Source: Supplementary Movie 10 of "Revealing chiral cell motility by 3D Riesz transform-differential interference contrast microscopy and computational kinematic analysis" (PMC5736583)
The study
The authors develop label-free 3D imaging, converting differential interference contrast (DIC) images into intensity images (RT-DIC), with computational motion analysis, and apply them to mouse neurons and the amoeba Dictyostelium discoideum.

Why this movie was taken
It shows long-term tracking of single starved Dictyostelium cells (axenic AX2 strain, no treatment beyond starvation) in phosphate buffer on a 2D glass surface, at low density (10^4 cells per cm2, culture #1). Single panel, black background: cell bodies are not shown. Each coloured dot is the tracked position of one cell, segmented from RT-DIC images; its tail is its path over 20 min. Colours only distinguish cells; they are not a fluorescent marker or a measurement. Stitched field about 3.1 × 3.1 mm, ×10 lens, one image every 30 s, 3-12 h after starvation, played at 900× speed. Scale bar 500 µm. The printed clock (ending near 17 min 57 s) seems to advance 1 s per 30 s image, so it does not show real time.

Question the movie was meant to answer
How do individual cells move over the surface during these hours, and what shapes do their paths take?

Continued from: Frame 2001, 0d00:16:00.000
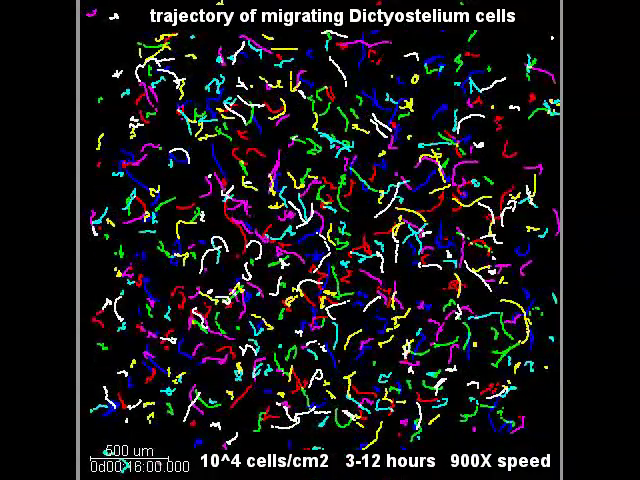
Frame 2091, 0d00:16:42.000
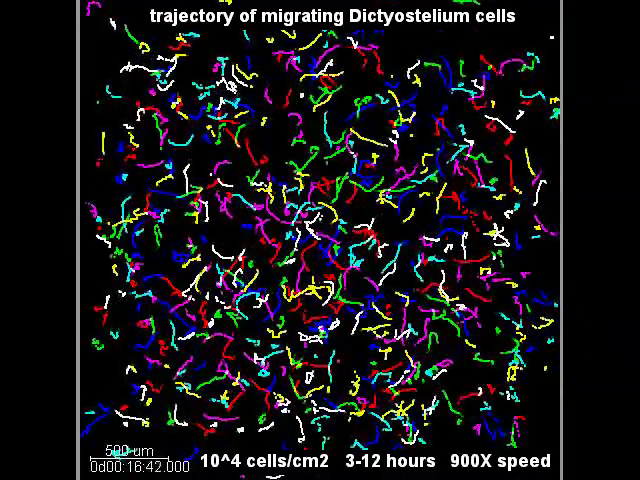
The amoebae, now about 11.4 h into starvation, still crawl mostly as individuals, and the 20 min paths have been almost completely renewed without a clear change in typical length. The broad arc near the right edge and the long downward run left of centre both faded, so front dominance lapsed again in those cells.

The V above and left of the centre did not simply disperse: within about 10 min it became a crossing of several paths, which remains. A curved path from the left now reaches it, but other neighbours keep unrelated headings, so contact or tracker switching explains it as well as local cAMP would. Just below the centre, a smooth arch gave way to a tight zigzag, probably from repeated pseudopod switching or tracker jumps between close cells.

Above and right of the centre, paths have joined end to end over roughly 600 µm for about 10 min. Brief following is possible, but no side paths feed in, so this is not convincing cAMP-guided streaming.

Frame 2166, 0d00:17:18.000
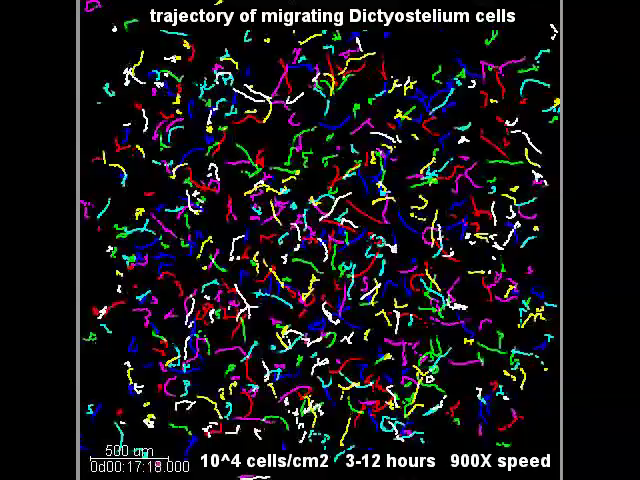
The amoebae, now about 11.7 h into starvation, still crawl mainly as individuals, but their paths have become more tortuous. The typical 20 min displacement has slipped from about 83 to 71 µm while speed held near 5.7 µm/min, and turns have sharpened; this is seen also where cells are sparse, so crowding and label swaps alone do not explain it. The long starvation may be weakening each cell's hold on one front. There is still no shared heading.

The crossing above and left of the centre kept its branched form for about 12 min, then broke into short tracks. Any contact or local cAMP there therefore failed to hold the cells. The end-to-end paths above and right of the centre briefly extended further, then separated, again without becoming a stream. The tight zigzag below the centre shrank away, while just right of the centre a cell made a nearly straight run of about 250 µm, so persistence still differs from cell to cell.

Below and left of the centre, a star of several arms formed and has lasted about 10 min; other paths now meet in the upper left. Brief contacts or tracker switching could explain both. Neighbours keep mixed headings, so even near the end of the recording no aggregation centre is evident.

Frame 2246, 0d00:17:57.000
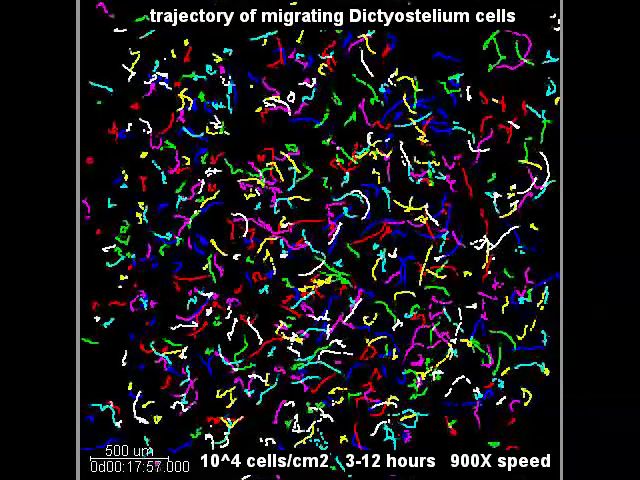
The amoebae, now about 12 h into starvation, end the recording as dispersed solitary crawlers, with new 20 min paths no longer on average than before and no shared heading. The near-straight run right of centre faded. Just above the centre, another cell's path bent clockwise from a shallow arch into a hook roughly 150 µm across, so it kept one front while steering to one side. The large ring in the upper right is different: separate tracks form its sides, so one turning cell did not draw it.

The star below and left of centre broke up, while the upper-left meeting point shrank into a winding knot, and right of centre a tight cluster formed and loosened within about 15 min. Contact or tracker switching could explain these, and no streams entered them.

Over 9 h, paths straightened until about 9-10 h and became more tortuous again after 11 h, and persistence came and went within cells. Cells more than about 40 µm apart neither shared headings nor approached each other more than chance predicts. Starvation alone thus produced no visible aggregation at this density, as expected below the density at which other cultures aggregate (PMC6889452), though cells may still have become cAMP-responsive.

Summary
Starved Dictyostelium amoebae crawl by extending actin-filled pseudopods while myosin II contracts the rear. In other work, new pseudopods tend to form near the existing front, giving a persistent random walk, and dense cultures relay cAMP and stream together. At 3 h (clock 0:00) the tracked cells were scattered at random, nearest tracked neighbours about 60 µm apart. By about 4 h (2:16) most were crawling independently, typically ending 60-70 µm away after 20 min. Paths then straightened more than cells sped up: typical 20 min displacement rose to about 85 µm by 7 h (8:09) and 90 µm near 10 h (13:18-14:43), while speed rose only from 5 to 6 µm/min. Moves over 150 µm in 20 min went from 1-2% to 15-20% of tracked cells. After 11 h (17:18) turns sharpened again and displacement fell to about 70 µm. Individual cells switched between straight runs, arcs and winding. Crowded knots and end-to-end chains mostly dissolved within 10-20 min, a few lasting over half an hour. At 12 h (17:57) cells were still dispersed, with no streams or aggregation centres.

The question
The cells move individually, with no shared heading, along arcs, hooks, zigzags and straighter runs; 2:16, 8:09, 11:23, 14:43 and 17:57 all show the same mixture. Many closed rings are drawn by two or more cells, but true single-cell curls exist (8:48, 15:21, 17:57). Over the hours, persistence rises to about 9-10 h and falls after 11 h. The rise matches other starving cells, which suppress pseudopods away from the front and disperse further (PMC2729374). Tails cover just 20 min, label swaps can join or break tracks, and these averages come from cells trackable that long, so no cell can be followed confidently over 9 h. Pseudopods and contacts are not shown, so the mechanism of turning remains inferred.

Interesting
First, cells turn slightly clockwise as displayed, about 2° per 4 min on average (95% range 1-3°), in both halves of the field. It is far smaller than the random turning, so single paths curl either way. I am moderately sure of it. One study of wild-type cells found left and right turns equally frequent (PMC2358978), whereas a chemotaxis-deficient strain drifts clockwise (PMC13710842). An asymmetric actin cortex could cause it. Imaging from above and below, with an F-actin or myosin II reporter and inhibitors, would test this.

Second, no aggregation appeared by 12 h. Cells more than 40 µm apart neither aligned nor approached. Secreted factors may be too dilute: other cultures failed to aggregate below about 2 × 10^4 cells/cm2 without added density factors (PMC6889452). I am confident of the absence, unsure of the cause. Raising density, adding conditioned medium or cAMP pulses, or imaging a cAMP FRET sensor would separate the possibilities.

Third, knots and chains repeatedly formed and dissolved, such as the cluster near the upper right edge at 14:43. They could be brief contacts, local following or tracker errors, and my confidence is low. Checking the RT-DIC images and repeating with adhesion or cAMP-receptor mutants would test this.

